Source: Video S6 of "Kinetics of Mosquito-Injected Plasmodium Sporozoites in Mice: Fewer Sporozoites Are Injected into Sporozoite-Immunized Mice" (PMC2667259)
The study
The authors use fluorescence microscopy to follow Plasmodium berghei sporozoites delivered by Anopheles stephensi mosquitoes into the skin of non-immunized mice and mice immunized against sporozoites. They also film infected mosquitoes salivating into drops of medium on a slide.

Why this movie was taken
It is one of the slide experiments, done to watch delivery directly, outside the mouse. An infected mosquito is immobilized on a microscope slide with its feeding stylets under a coverslip, and salivates into 5 µl of RPMI medium. The medium contains the monoclonal antibody 3D11, against the repeat region of the P. berghei circumsporozoite (CS) protein, conjugated with FITC (green). Sporozoites express the red fluorescent protein RedStar (red). The long structure crossing the field is the proboscis; its distal end lies at left. Control movies use FITC-conjugated BSA instead. Single panel; 58 frames, each a 1 s capture, covering 3 min 28 s in real time (about 3.6 s per frame if evenly spaced). No clock or scale bar is visible in the frames supplied.

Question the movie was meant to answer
How do sporozoites and the labelled medium behave in and around the proboscis when the mosquito salivates into medium containing this antibody?

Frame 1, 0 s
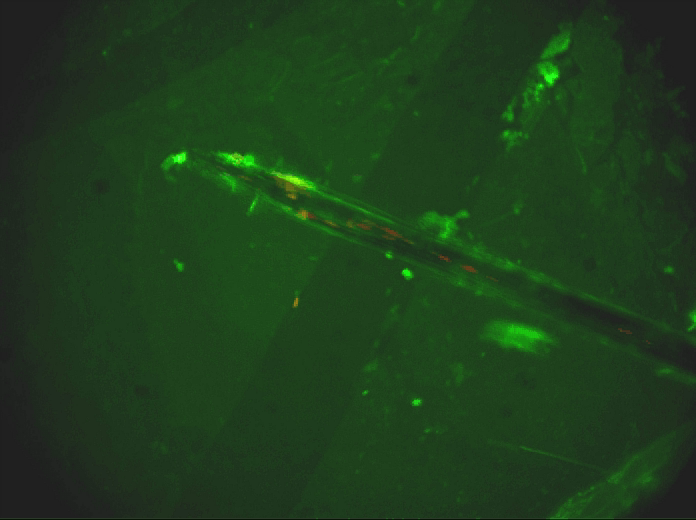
The mosquito's feeding stylets carry two separate channels: saliva leaves through the narrow canal of the hypopharynx, while fluid is sucked up the food canal enclosed by the labrum, drawn by pumps in the head. *Plasmodium* sporozoites stored in the salivary glands normally ride out with saliva into skin. Their surface is coated with CS protein, which they shed as they glide; antibodies to its repeats can bind this coat, produce precipitates and immobilize the parasite. Here 3D11-FITC fills the medium, so the experiment asks where antibody meets the parasites, and whether medium and sporozoites travel only outward or also back up the proboscis.

At the start, RedStar sporozoites already lie in the proboscis, singly or in small clumps strung along its axis, most densely in the distal half. Its core is darker than the surrounding medium, so there is little sign yet of labelled medium filling the food canal, though which channel holds each parasite cannot be resolved. Nearer the tip, RedStar overlaps FITC, as it does in a small body free in the medium, probably an ejected, antibody-coated sporozoite. The bright FITC along the stylet edges could be bound antibody, shed CS protein or cuticle autofluorescence. One frame cannot show flow or motility.

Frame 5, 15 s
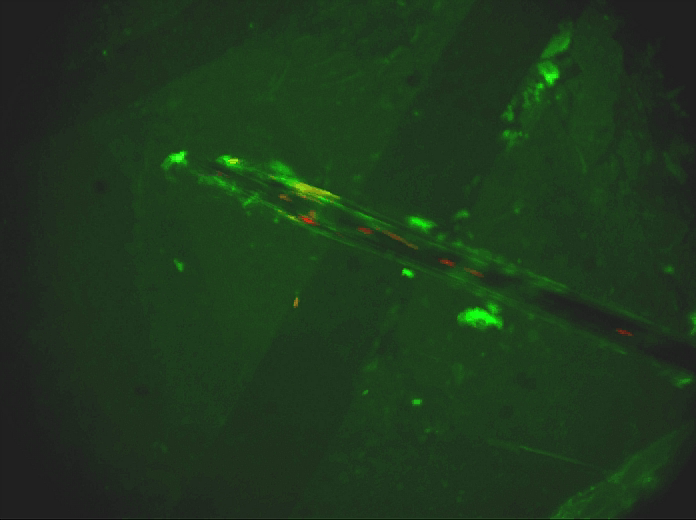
The mosquito is already moving its mouthparts, and the sporozoites inside move with them: the RedStar file lies near its starting place at 4 s, about two parasite lengths farther toward the head at 7 and 11 s, and back again by 15 s. Parasites at mid-shaft and near the head make the excursion together and keep their spacing, so this is a real displacement of the group rather than a focus change. Passive carriage, by a sliding stylet or by saliva moving to and fro, explains that better than individual gliding.

There is no clear sign of a salivary pulse. None of the parasites can be followed out of the tip, and the medium just beyond it is not darkened, whereas in the control with FITC-BSA secreted saliva leaves a dark globule there. The core stays dark toward the head, so labelled medium has not visibly filled the food canal. FITC-bright clumps beside the shaft move and change outline, most abruptly before 4 s, probably pushed by the stylets or local flow. The free RedStar/FITC-positive body stays put, as an antibody-immobilized sporozoite would, but a dead or stuck one would too. RedStar and FITC still overlap along the distal stylet edge, though superimposed layers could produce this.

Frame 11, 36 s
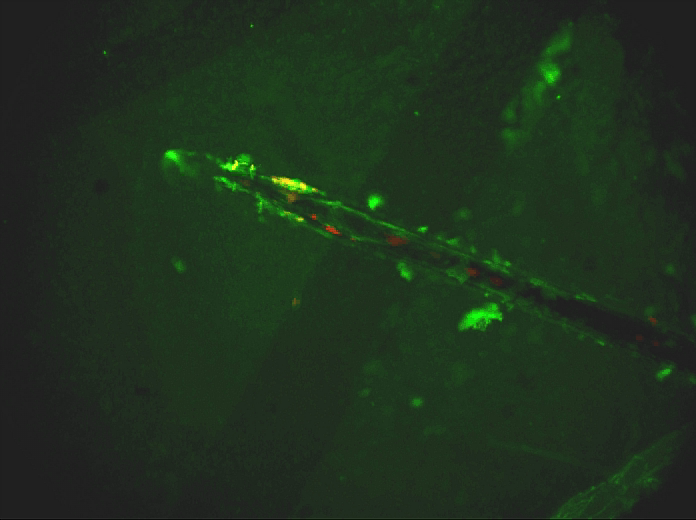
The sporozoites keep shuttling back and forth in the shaft as a group: the file is still tipward at 18 s, lies farther toward the head at 22 s, back near its starting place by 26-33 s, then headward again at 36 s. Because the parasites keep their order and much of their spacing, they are probably carried passively rather than gliding individually. The FITC-rich patch on the distal edge does not follow these swings, and at 36 s a FITC-bright clump beside the shaft lies nearer the tip than at 15 s, while the file is headward. So the whole proboscis is not simply shifting. Either the saliva column moves to and fro, or an inner stylet slides within its neighbours, carrying parasites with it.

No net delivery is evident: no parasite can be followed out of the tip, and the core stays dark, without visible inflow of labelled medium. The RedStar bodies near the head at 36 s fit the parasites already there, displaced headward with the rest of the file. The free RedStar/FITC body stays in place; its dimming affects both labels together and reflects a focus change, not lost antibody.

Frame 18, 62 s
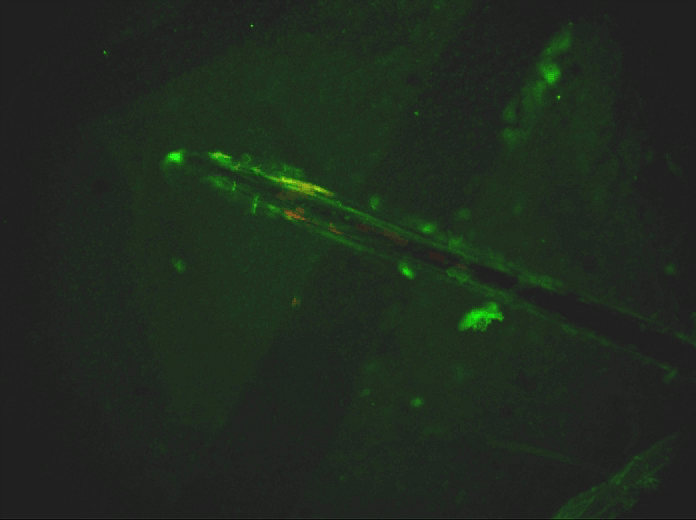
The sporozoites continue to shuttle as a file without being delivered. They hold their headward position until 44 s, lie nearer the tip at 47-55 s, return headward at 58 s and are tipward again at 62 s; each swing carries them about two parasite lengths. Because the file reverses with its order and approximate spacing kept, the parasites are probably still carried passively rather than gliding.

The FITC-bright clump beside the shaft moves the opposite way: tipward at 40-44 s, headward at 47-55 s and tipward at 58 s. Labelled material along the shaft also changes shape in step with the swings, while the antibody-rich distal patch shifts less. This tips the balance toward stylets sliding against one another, as mosquito maxillae slide beside the labrum in skin (PMC3521732), though saliva moving to and fro remains possible.

RedStar bodies near the head come and go with the cycle, again as parts of the same file. The RedStar dimming at 62 s is most likely defocus. The distal clump now partly overlaps FITC, but stylet-edge label superimposed on it could explain that as readily as antibody binding. The core stays dark, so there is still no visible uptake of medium.

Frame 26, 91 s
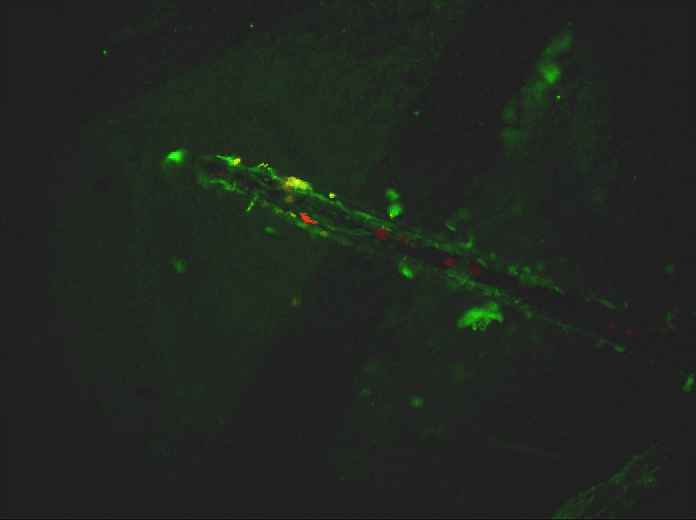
The sporozoites keep shuttling without being delivered: the file lies headward at 66 s, tipward at 73-77 s, headward at 80 s, and tipward again at 88-91 s with little movement between those last two times. The bright distal clump and the parasites behind it move by similar amounts, as expected if fluid or a sliding stylet carries them.

Two groups now separate more clearly. Parasites in the dark core are RedStar-positive with little FITC and move with the cycle, so they are probably still shielded from antibody. FITC/RedStar bodies on the distal edge, including small ones sharp near the tip from 73 s and farther back from 80 s, barely follow it. These are probably sporozoites or their remnants outside the core, coated with 3D11 and stuck to cuticle; they may simply have come into focus.

The clump is now sharp and mostly FITC-free, so its overlap at 62 s was probably superposition. The core shows no inflow of medium, whose slight dimming probably reflects bleaching or focus.

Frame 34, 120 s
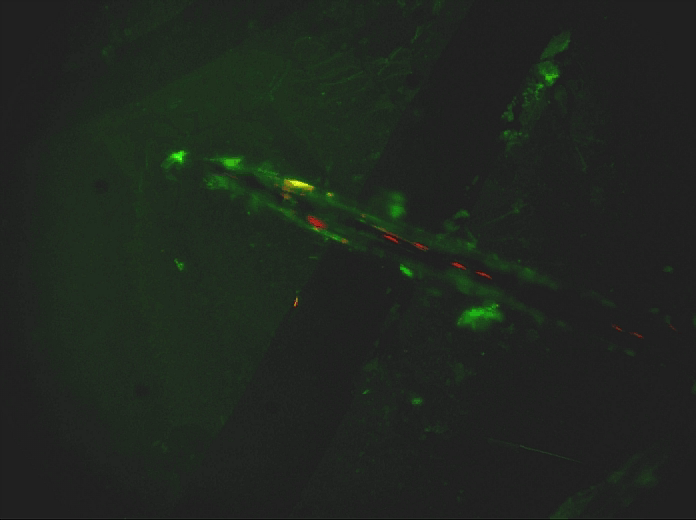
The file in the core now resolves into slender, individual sporozoites lying lengthwise, several of them well separated and almost end to end, with others in a thin parallel row beside them. That suits a narrow channel such as the hypopharyngeal salivary canal, but the walls are not resolved and the two rows may lie in different channels. The file parasites carry RedStar with little FITC, so they are probably still shielded from antibody. The free body is similarly slender but carries both labels and stays put, strengthening its reading as an antibody-coated sporozoite. A refocus at 99 s reveals these shapes.

Shuttling continues: the file is tipward at 95 s, headward at 99 s, tipward at 102-106 s, headward at 109 s, tipward at 113-117 s and partly headward at 120 s. Parasites from mid-shaft to near the head, and the distal clump, shift by similar amounts, while the FITC clump beside the shaft again swings the opposite way. This adds weight to stylets sliding against one another, although a moving fluid column could also carry the file uniformly. Faint second images of the parasites at 99 s suggest a swing can happen within one 1 s capture, so the true rhythm may be faster than these frames show.

No parasite is seen leaving, and no labelled medium visibly enters the core. The diffuse FITC beside the proximal shaft has itself nearly faded away, so a dark core there now says little.

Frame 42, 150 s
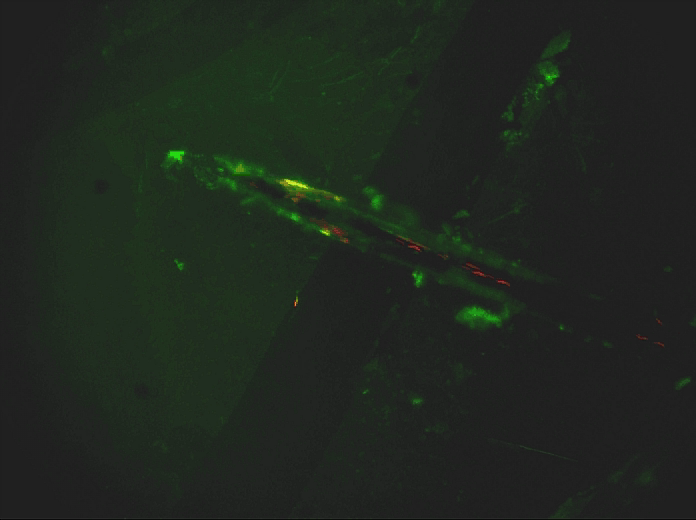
One sporozoite now breaks ranks and travels toward the head inside the proboscis. It lies in the thin row beside the file until 131 s, moves ahead of its neighbours from 135 to 142 s and is abreast of the next file member by 146 s, about three parasite lengths gained relative to the file. It carries RedStar with little FITC. It could be drawn headward by suction in a second channel, ratcheted by a sliding stylet or gliding; sporozoites can glide at micrometres per second (PMC12884444), so speed does not exclude that. It is moving away from delivery.

The rest of the file keeps cycling with order and spacing preserved, probably carried passively: headward at 124 s, partly back by 131 s, near its tipward limit from 135 to 146 s, then headward at 150 s. The external FITC clump and the RedStar/FITC bodies on the distal edges move the opposite way, and one RedStar body beside the file near the head is tipward at 124 and 150 s if it is the same parasite. Such counter-movement favours stylets sliding against one another, each carrying its own parasites, over saliva simply moving to and fro, though both could occur.

The counter-movement has a net headward bias outside the file: a labelled body on one distal edge has crept headward by one to two parasite lengths by 146 s. The distal clump spreads at 124 and 150 s mainly because it moved during the exposure, as faint second images of the file show. Its FITC overlap at 150 s comes from a labelled edge body swinging tipward to lie against it. No uptake of antibody is visible in the core.

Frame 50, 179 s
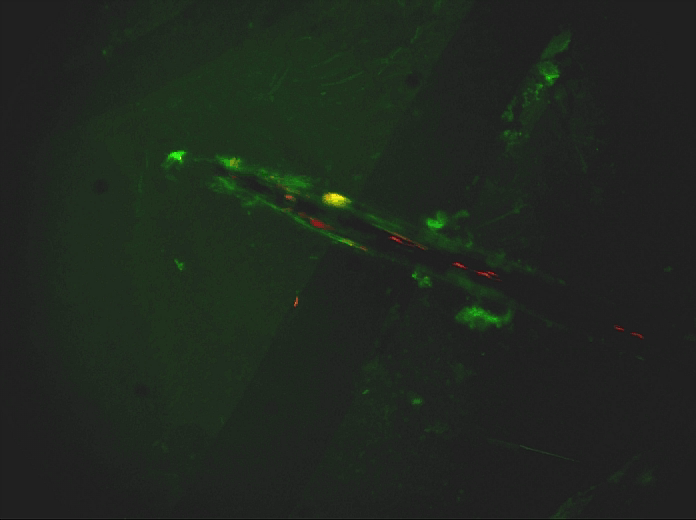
The travelling sporozoite keeps moving headward within the proboscis: just past the first file member at 153 s, it reaches the next at 161 s and lies slightly beyond it at 175 s. That is about five parasite lengths gained in roughly 44 s since 131 s, while the other file members keep their order and spacing. Suction, stylet ratcheting and gliding all remain possible. The file itself swings on: tipward at 153 s, headward at 157 s, mostly tipward at 161 and 168 s, headward and streaked at 164 and 172 s, then tipward at 175-179 s. The streaks are most likely movement during the exposure.

A RedStar/FITC-positive body on the distal stylet edge shifts headward and then regroups. The elongated patch, which already reached headward at 131 and 146 s but slipped back at 150 s, lies farther headward at 153 s and no longer returns when the file swings headward. It becomes compact from 164 s. If it is the same material, it rides on a moving stylet or is a loose aggregate rather than being fixed to still cuticle. Antibody cross-linking shed CS protein and several sporozoites could bundle them, but sliding stylets could compress or turn it. The FITC clump beside the shaft is also carried headward, by several parasite lengths between 157 and 179 s, so material outside the core is being ratcheted or washed toward the head. Free sporozoites in the FITC-BSA control also drift headward along the shaft, so this carriage need not depend on antibody.

A brief refocus at 168 s blurs the inner file and shows several RedStar bodies in the distal clump, supporting a group of sporozoites. The file still carries little FITC, and neither delivery nor uptake of medium is visible.

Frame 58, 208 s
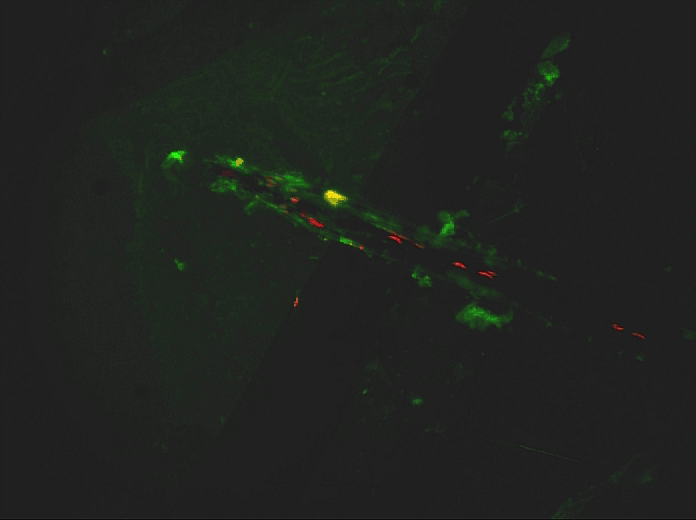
The proboscis ends the movie still cycling, with no parasite seen delivered. The inner file stays tipward through 193 s, is headward at 197 and 204 s, blurred by movement at 201 s, and tipward again at 208 s in nearly its 179 s arrangement. The sporozoite that had travelled headward now stays beside the file member it reached. The foremost RedStar body in the core, close to the tip, moves with the file and reappears inside the shaft at each tipward swing, as it did early on; the salivary column has therefore not been pushed out.

A RedStar/FITC body on one distal edge still swings opposite to the file, supporting stylets sliding against one another. The external FITC clump, having moved headward by 186 s, now shifts by less than half a parasite length per cycle, against about three before, so it has probably caught on something or lost contact with the moving stylet. The compact RedStar/FITC body also stays almost still. It looks lumpier in the sharper 208 s view but remains compact, so its earlier regrouping was not just defocus; it is probably a 3D11-coated aggregate of sporozoites or their remnants.

File parasites carry far less FITC relative to RedStar than the compact body, consistent with antibody reaching sporozoites mainly outside the canal. A FITC-bright cap persists at the tip. The diffuse FITC drops abruptly between 186 and 190 s, probably from an exposure or focus change, so a dark core is weak evidence against uptake of medium.

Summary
Mosquito saliva leaves through the hypopharynx, while fluid is drawn up the separate food canal; sporozoites normally leave with saliva. Here RedStar sporozoites lie along the proboscis from 0 s. From 7 s to 208 s an inner file of them shuttles headward and tipward by about two parasite lengths, with no net advance toward the tip and with its order largely kept, so they are probably carried passively. FITC-positive material outside swings the opposite way (clearest at 36-172 s), favouring stylets sliding against one another, although saliva may also move to and fro.

One sporozoite breaks from this pattern: between 131 and 175 s it travels headward inside the proboscis, gaining about five parasite lengths on the file. Labelled bodies on the distal edges and a FITC clump beside the shaft also end farther headward. One edge body, elongated at 150 s, is compact by 164 s and remains so at 208 s. Sharper focus from 99 s shows slender file parasites with little FITC, probably shielded from 3D11. RedStar/FITC-positive bodies occur on the distal edges and, in one case, free in the medium. No sporozoite is seen leaving.

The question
The movie answers partly. Sporozoites in the proboscis move back and forth rather than streaming out (11, 36, 91, 150 and 208 s); the foremost one stays inside the tip, and the one clear net movement in the core is headward. No dark globule of secreted saliva appears at the tip, unlike in the BSA control and the other 3D11 movie. FITC lies mainly along the stylet surfaces, in a persistent cap at the tip and on RedStar bodies at the distal edges or free in the medium, while the inner file stays mostly FITC-free (91, 150, 208 s). Antibody therefore probably meets parasites mainly outside the canal.

Uptake of medium is unresolved: the core stays dark, but diffuse FITC fades and focus changes. In the BSA control dozens of sporozoites lie free in the medium and the stylet edges are little brighter than it, which fits antibody-dependent precipitate and retention here and makes cuticle autofluorescence a weaker explanation for the bright edges. With one mosquito in each movie, causation is not shown.

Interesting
1. The inner file and outer material move in opposite directions. Stylet sliding could thus shuttle parasites without saliva flow. I am fairly confident of the opposition, less of its cause. Blurred and doubled parasites show that swings can be faster than the sampling. Fast imaging with fluorescent beads in the medium and labelled saliva would separate stylet motion from flow.

2. One sporozoite overtakes its neighbours toward the head between 131 and 175 s. Its movement is secure; suction up the food canal, ratcheting by a stylet and gliding could each explain it. Killed or motility-deficient sporozoites, with the canal walls labelled, would distinguish these.

3. The RedStar/FITC body on the distal edge moves headward and compacts between 150 and 164 s. Antibody may cross-link sporozoites and shed CS protein, or stylets may compress them. Compaction is fairly secure, its cause a guess. Labelled Fab fragments, which bind but cannot cross-link, compared with intact 3D11 and FITC-BSA, would test this.

4. A FITC-rich cap persists at the tip while the file makes no progress toward it. A CS-antibody precipitate could be obstructing the outlet, but debris or simply no salivation could also explain it. Measuring saliva output with and without 3D11, in infected and uninfected mosquitoes, would help.

